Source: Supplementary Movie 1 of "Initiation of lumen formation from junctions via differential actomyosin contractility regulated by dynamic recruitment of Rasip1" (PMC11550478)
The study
The authors film endothelial cells in living, anaesthetised zebrafish embryos while the dorsal longitudinal anastomotic vessel (DLAV) forms by the joining of neighbouring sprouts. They ask how cell-cell junctions and apical (lumen-facing) membrane become separate compartments, and what the protein Rasip1 does in this.

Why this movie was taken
It introduces the model process, alongside a schematic of two tip cells joining, and covers several DLAV sprouts. No mutation or treatment is mentioned for it. Green is Cdh5-Venus, reporting the endothelial junction protein Cdh5 (VE-cadherin). Magenta is GFP-Podxl1, reporting the surface glycoprotein podocalyxin, used as an apical marker. Where both overlap, the signal looks white. It is a single merged panel from confocal imaging starting at 30 hours post-fertilization. Arrows in the first frame label a junctional "Patch" and a "Nascent ring". The printed clock runs from 00:00 to 140:00, apparently minutes:seconds; many file frames are repeats. No scale is given.

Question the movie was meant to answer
How do the shape of the Cdh5 contacts and the distribution of Podxl1 change over time between neighbouring sprouts?

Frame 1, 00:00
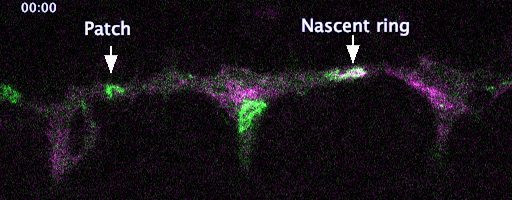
Endothelial tip cells from neighbouring intersegmental sprouts are joining here to build the DLAV, and their contacts are at different stages of maturity. In zebrafish, sprouts climb between the somites, and their tip cells then branch along the dorsal side of the neural tube until they touch. VE-cadherin (Cdh5) gathers where they meet. In other work, this first spot opens into a ring of junction that encloses new apical membrane, while much Podxl1 at first lies outside the apical site (PMC11564304). Podocalyxin, a heavily sialylated glycoprotein, is thought to help the facing membranes separate into a lumen. The movie asks how the mixed contact sorts into a junctional rim and an apical centre; the wider study asks how Rasip1 contributes.

Three sprouts already form an almost continuous bridge. At the labelled patch, Cdh5 is a compact cluster with little Podxl1, as expected of a young contact. At the nascent ring, Cdh5 has lengthened along the vessel axis and strong Podxl1 overlaps it, so apical material has arrived but the two are not yet resolved as separate domains. In the middle sprout, Cdh5 outlines an elongated loop, probably the tip–stalk cell junction. Podxl1 is concentrated just dorsal to it, perhaps an intracellular pool in the tip cell. This very bright Cdh5 loop gives little signal in the Podxl1 channel, so the overlap at the nascent ring is probably real Podxl1 rather than spectral spill-over. No open lumen is evident along the bridge.

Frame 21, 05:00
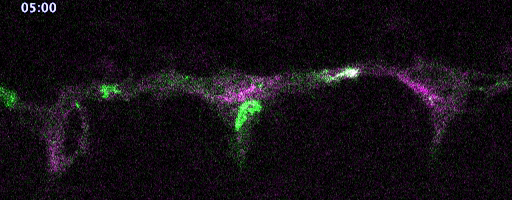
Over these five minutes the contacts remodel only subtly, and none advances clearly to a new stage. At the nascent ring, Cdh5 and Podxl1 still coincide, with their shared signal strongest at the end facing the third sprout and a thinner strand trailing back along the bridge. Neither protein has clearly been gained or lost at the contact, so the membrane there still holds junctional and apical protein together, and I see no Podxl1 centre cleared of Cdh5.

The patch stays a small, irregular Cdh5 cluster with little Podxl1, so adhesion persists there without obvious apical delivery. In the middle sprout, the Cdh5 loop has narrowed ventrally into a hook, probably because the junction's two sides moved closer or one left focus. Podxl1 just dorsal to it now forms a more slanted band, consistent with a mobile pool, though one time step cannot show where it is going.

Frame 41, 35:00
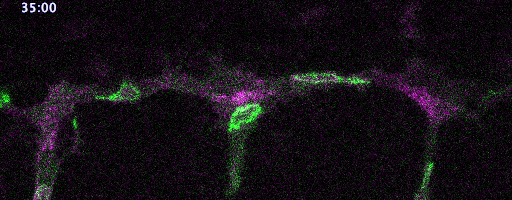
The nascent ring is now sorting its mixed contact into a junctional rim around a small apical centre. Cdh5 spreads along the bridge without obvious net loss: two strands are first hinted at by 10–15:00, blur together at 20:00, and by 25–35:00 enclose a slender loop with weak Podxl1 inside and a Cdh5 tail toward the third sprout. Podxl1 instead falls by about a third across the contact between 05:00 and 25:00. The Podxl1 pools in the middle and third sprouts dim by less than a tenth, so bleaching alone is unlikely. The early Podxl1 probably disperses, is internalised or leaves the focal plane, rather than simply settling in the centre. Junctional actin and adhesion may carry Cdh5 outward as the cells extend their overlap, but the movie does not show the force. No open lumen is resolved.

The patch follows later: its Cdh5 stretches into a short line, then opens into a small loop toward the middle sprout by 30–35:00, with only modest Podxl1. So here the junction reshapes before obvious apical enrichment.

The middle loop re-widens until about 25–30:00, then narrows slightly, so its earlier hook was reversible or a matter of tilt. Its dorsal Podxl1 pool stays put, giving no sign of delivery into that loop. The stalks' sudden lengthening at 25:00 probably reflects a changed imaging depth, not growth.

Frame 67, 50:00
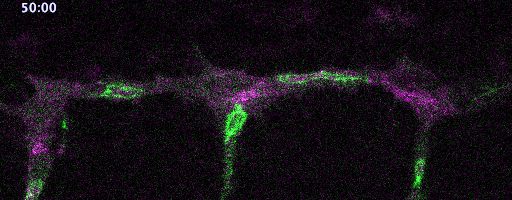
Both anastomotic contacts are now elongating as rings, so the cells are extending their overlap along the future vessel. The former nascent ring lengthens by roughly a fifth. Its two Cdh5 strands stay resolved through 40:00, close together, with Podxl1 between them strongest at the end facing the middle sprout; by 45–50:00 they run farther along the bridge with weak Podxl1 still inside. This supports a junctional rim around a narrow apical strip, though no open lumen is resolved.

The former patch changes more: its small loop with a trailing Cdh5 line becomes a longer two-sided ring by 50:00, probably as the line splits open and joins the rim. Podxl1 inside it is modest, a little under twice the level along the neighbouring bridge, some of which may simply be two cells' membranes lying together. In other work on this vessel, actin-driven junction-based lamellipodia elongate such contacts (PMC6119192); that is plausible here, but actin is unlabelled.

The middle loop swings into line with its stalk and narrows, its dorsal tip reaching toward the Podxl1 pool. This could be axial stretching or rotation of the junction. The pool slants toward the bridge, but I see no transfer into either ring.

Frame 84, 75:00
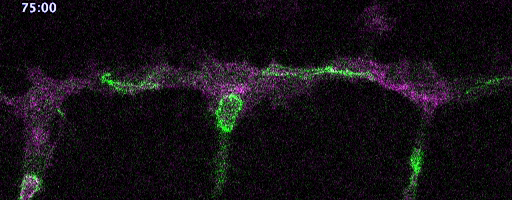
Both bridge contacts keep elongating, which enlarges the cells' overlap along the DLAV, but their rings do not widen steadily. The shorter ring stretches from about 60:00, with Cdh5 concentrating at the end facing away from the middle sprout. By 75:00 one side has faded, leaving a hooked strand, more likely a tilted or partly out-of-focus ring than a lost junction. The longer ring first opens, becoming about 40% wider by 65:00 than at 50:00, then narrows again by 70–75:00 as it extends farther toward the middle sprout. Podxl1 between its strands stays weak throughout. Lengthening and brief widening are therefore not yet lumen opening.

The middle sprout's loop changes most: it broadens through wedge and lobed shapes into a rounded oval with a sharp Cdh5 rim, so its earlier narrowing was reversible. Podxl1 stays mostly dorsal to it, now flattened near the rim and more diffuse, without clear entry. By contrast, a stalk junction in the sprout beyond the shorter ring now plainly encloses Podxl1, the clearest separation of junctional and apical domains so far.

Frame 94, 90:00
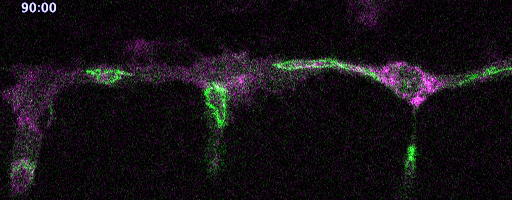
The third sprout's tip cell, next to the longer ring, is pulling its body into a compact, rounded form while staying tethered to its neighbours. Its broad, diffuse Podxl1 gathers at the periphery by 85:00 and surrounds a dim centre by 90:00, while its link to the stalk thins to a thread. Rounding before division is a reasonable guess, but contraction or cell-body movement could look the same. The dim centre is more likely the nucleus than a lumen, since no Cdh5 rim surrounds it.

The longer contact shifts toward the rounding cell between 85:00 and 90:00. Its end near the middle sprout, flared until 85:00, draws back by more than a tenth of the contact's length and becomes pointed, while its Cdh5 tail reaches farther toward the rounding cell. The shrinking cell body may be pulling on the junction, although the tissue also jumps slightly in this step. Podxl1 along the ring brightens together with Cdh5, so this may be membrane bunching or better focus rather than selective apical enrichment.

The shorter contact goes from hook to V to a closed, two-sided ring by 90:00, supporting the view that its junction was not lost. It is now about a fifth shorter, so elongation is reversible or its tilt has changed. The middle loop narrows ventrally again, with Podxl1 still mainly outside it.

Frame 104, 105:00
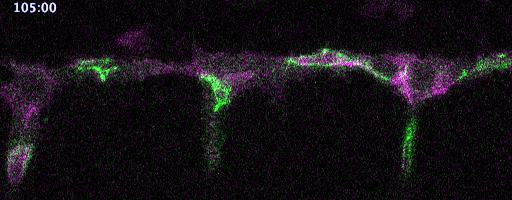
The third sprout's tip cell divides, which confirms the mitotic-rounding guess; the earlier dim centre was therefore probably the chromosome and spindle region, since condensed chromatin excludes cytoplasmic signal in dividing tip cells of this vessel (PMC4610218). Podxl1 parts into two masses across a cleared band at 95:00, and by 100:00 two rounded daughters, each with a dim centre, stand apart along the vessel axis. One keeps the longer ring's contact; the other holds the stalk thread and the far bridge. By 105:00 both have respread and meet again, with a short line of overlapping Cdh5 and Podxl1 between them, probably a new daughter–daughter junction. The dark gap may have hidden an out-of-focus midbody.

The longer ring's end near the middle sprout keeps drawing back until 100:00, then starts to re-extend at 105:00 as the daughters respread, which fits a pull from the rounded cell being released. At 105:00 the ring also bows open, and its Podxl1 has risen relative to Cdh5, its clearest rim-and-centre arrangement yet. Tilt could contribute. Beyond the far daughter, the next bridge contact also broadens from a thin Cdh5 line into a wider band with some Podxl1. The third stalk's Cdh5 lengthens toward the daughters. The shorter ring becomes an irregular, branched contact, and the middle loop compacts into a wedge, so maturation remains uneven.

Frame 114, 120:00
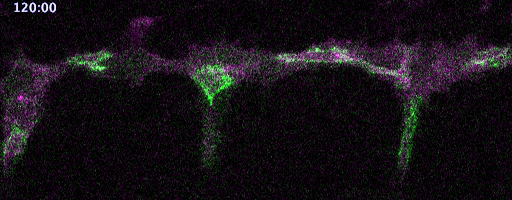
The longer ring opens to its widest so far at 110–115:00, about a third wider than at 105:00, with Cdh5 as a sharp rim around a centre filled with Podxl1. This is the movie's clearest separation of the two domains in a bridge contact up to now; by 120:00 it has narrowed somewhat, so the opening is partly reversible or tilt, and no open lumen is resolved.

The two daughters of the divided tip cell settle back into the vessel, and their new junction is tied into the existing contacts. Podxl1 loses its bright accumulations and spreads through both flattened cells, while the Cdh5–Podxl1 line between them persists and lengthens by 115:00. The longer ring's Cdh5 tail stops short of this line at 110:00 but meets it by 120:00. In other work, dividing tip cells deposit a new junction at their division plane (PMC4610218), so division has probably added a cell border without breaking the bridge.

Below, the stalk's Cdh5 is two strands by 110–115:00, perhaps opposite sides of a widening contact. Beyond the far daughter, the bridge contact becomes a broad two-sided band with more Podxl1. The middle loop broadens to a ventrally pointed shape, and its dorsal part now overlaps Podxl1, as its rim has expanded into the region of the pool. The shorter contact becomes two-stranded again. In the first sprout, the stalk's once clear Podxl1-filled outline becomes irregular as the sprout widens.

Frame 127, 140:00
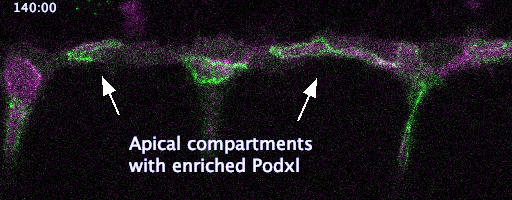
Both anastomotic contacts finish as elongated junctional rims around Podxl1-containing membrane, which the authors now label apical compartments. In the shorter contact, Cdh5 strands joined toward the first sprout extend toward the middle sprout around modest Podxl1, about twice the level along the neighbouring bridge. The longer contact becomes two consecutive two-stranded stretches that meet at a kink from 125–130:00: the original ring near the middle sprout, and its former tail, which now carries Podxl1 between its strands toward the daughters. The ring is narrower than at its earlier peak, so sorting is real but fluctuating. The bridge contact beyond the daughters is also now a broad two-sided rim filled with Podxl1. No open lumen is resolved; these are probably apical sites that could later open and connect.

The middle loop's ventral point retracts into a rounded rim while its dorsal Cdh5 lengthens along the bridge, probably as the junction realigns with the DLAV. Podxl1 lies within it while the pool outside dims, which would fit apical material moving into a tip–stalk compartment, though transfer is not seen directly. The daughters' line fades from view by 135:00, leaving a small, poorly resolved patch. The third stalk's two strands merge dorsally, where Cdh5 now reaches the cell body, but stay separate further down. The first sprout's Podxl1-rich cell body rounds by 140:00, possibly before division, though the movie ends there.

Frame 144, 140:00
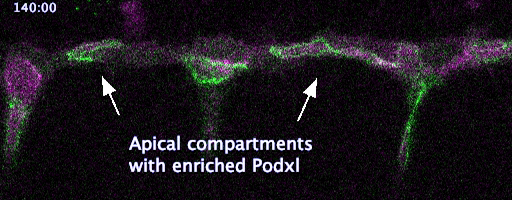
The endothelial cells show no change here, because the clock stays at 140:00 and this is the same time point held on screen. It therefore says nothing about whether the rings have become stable, or whether the rounded cell in the first sprout goes on to divide.

The held view does show where sorting has reached. Cdh5 borders both labelled contacts as two elongated strands with Podxl1 between them, more clearly in the longer contact than in the shorter one. Across the movie, patch-like or mixed contacts became junctional rims around apical membrane, through repeated widening and narrowing and despite a neighbouring division. Podxl1 probably reaches these sites by local delivery while Cdh5 is cleared to the rim, but the movie cannot separate delivery from redistribution within the membrane. Nor does it test Rasip1, which is neither labelled nor perturbed here.

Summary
Endothelial tip cells from neighbouring sprouts build the DLAV by turning adhesive contacts into Cdh5-rich rims around Podxl1-bearing apical membrane. At 00:00 one contact is a compact Cdh5 patch with little Podxl1; the other is a short line where both markers overlap. By 25–35:00 the overlapping contact becomes a slender two-stranded loop, its Podxl1 having fallen by about a third while Cdh5 was kept, and the patch opens into a small loop. Both lengthen by 50–75:00, extending the cells' overlap along the future vessel, but they narrow, widen and sometimes shorten rather than maturing steadily. The third sprout's tip cell rounds by 90:00, divides around 95–100:00 and respreads by 105:00, while the bridge stays connected. The longer ring's end near the middle sprout draws back during rounding, then the ring opens to its widest at 110–115:00 around stronger Podxl1, and by 120:00 its Cdh5 tail meets the probable daughter–daughter junction. At 140:00 both labelled contacts, and the one beyond the daughters, are elongated rims around Podxl1. No open lumen is resolved. In other work, actin-driven junction movement elongates such contacts (PMC6119192); actin is not labelled here.

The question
The movie answers this partly. The change in Cdh5 shape is clear: patch or line at 00:00, small loops at 35:00, and elongated two-stranded rings at 90:00 and 140:00. The Podxl1 change is clearest in the longer contact: it coincides with Cdh5 at 00:00, is weak between the strands from 25:00 to 85:00, rises relative to Cdh5 to a peak at 110–120:00, and remains above its 25–85:00 level at 140:00. A contact beyond the dividing cell goes from a thin Cdh5 line with almost no Podxl1 at 75:00 to a Podxl1-filled rim at 140:00. In the shorter contact Podxl1 stays modest, a little under twice the neighbouring bridge at 50:00 and about twice at 140:00. Spectral spill-over of Cdh5 into Podxl1 appears small, but tilt, limited depth and doubled membrane where cells overlap limit how well the domains can be separated. The movie cannot distinguish Podxl1 delivery from Cdh5 clearance, and it does not test Rasip1.

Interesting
First, a tip cell divides while holding its anastomotic contact (90–105:00). The contact's far end draws back toward the rounding cell and re-extends afterwards, so mitotic rounding may pull on the shared junction, which one daughter then keeps. I am confident of the division and the shift, less so of the pull or of any link to the ring's opening. Labelled chromosomes with photoconverted Cdh5 and a tension sensor, and comparison with non-dividing neighbours, would test this.

Second, rings open and narrow repeatedly, as in the longer contact between 50:00, 65:00 and 75:00 and again around 110:00. In other work, wild-type rings here grow overall with intermittent decreases and show oscillatory myosin constrictions (PMC11564304). That could explain this, but so could tilt; my confidence is moderate. Fast volumetric imaging with an actin or myosin reporter, then acute myosin inhibition, would separate them.

Third, the middle sprout's Podxl1 pool stays mostly dorsal to its Cdh5 loop for over an hour; Podxl1 inside the loop then rises from about 90:00 and stays raised to the end, while the pool outside dims. The pool may be an intracellular store feeding a tip–stalk apical compartment, a guess with low to moderate confidence. Photoconverting Podxl1 there, alongside a Rab11 vesicle marker, would show whether it moves into the loop.

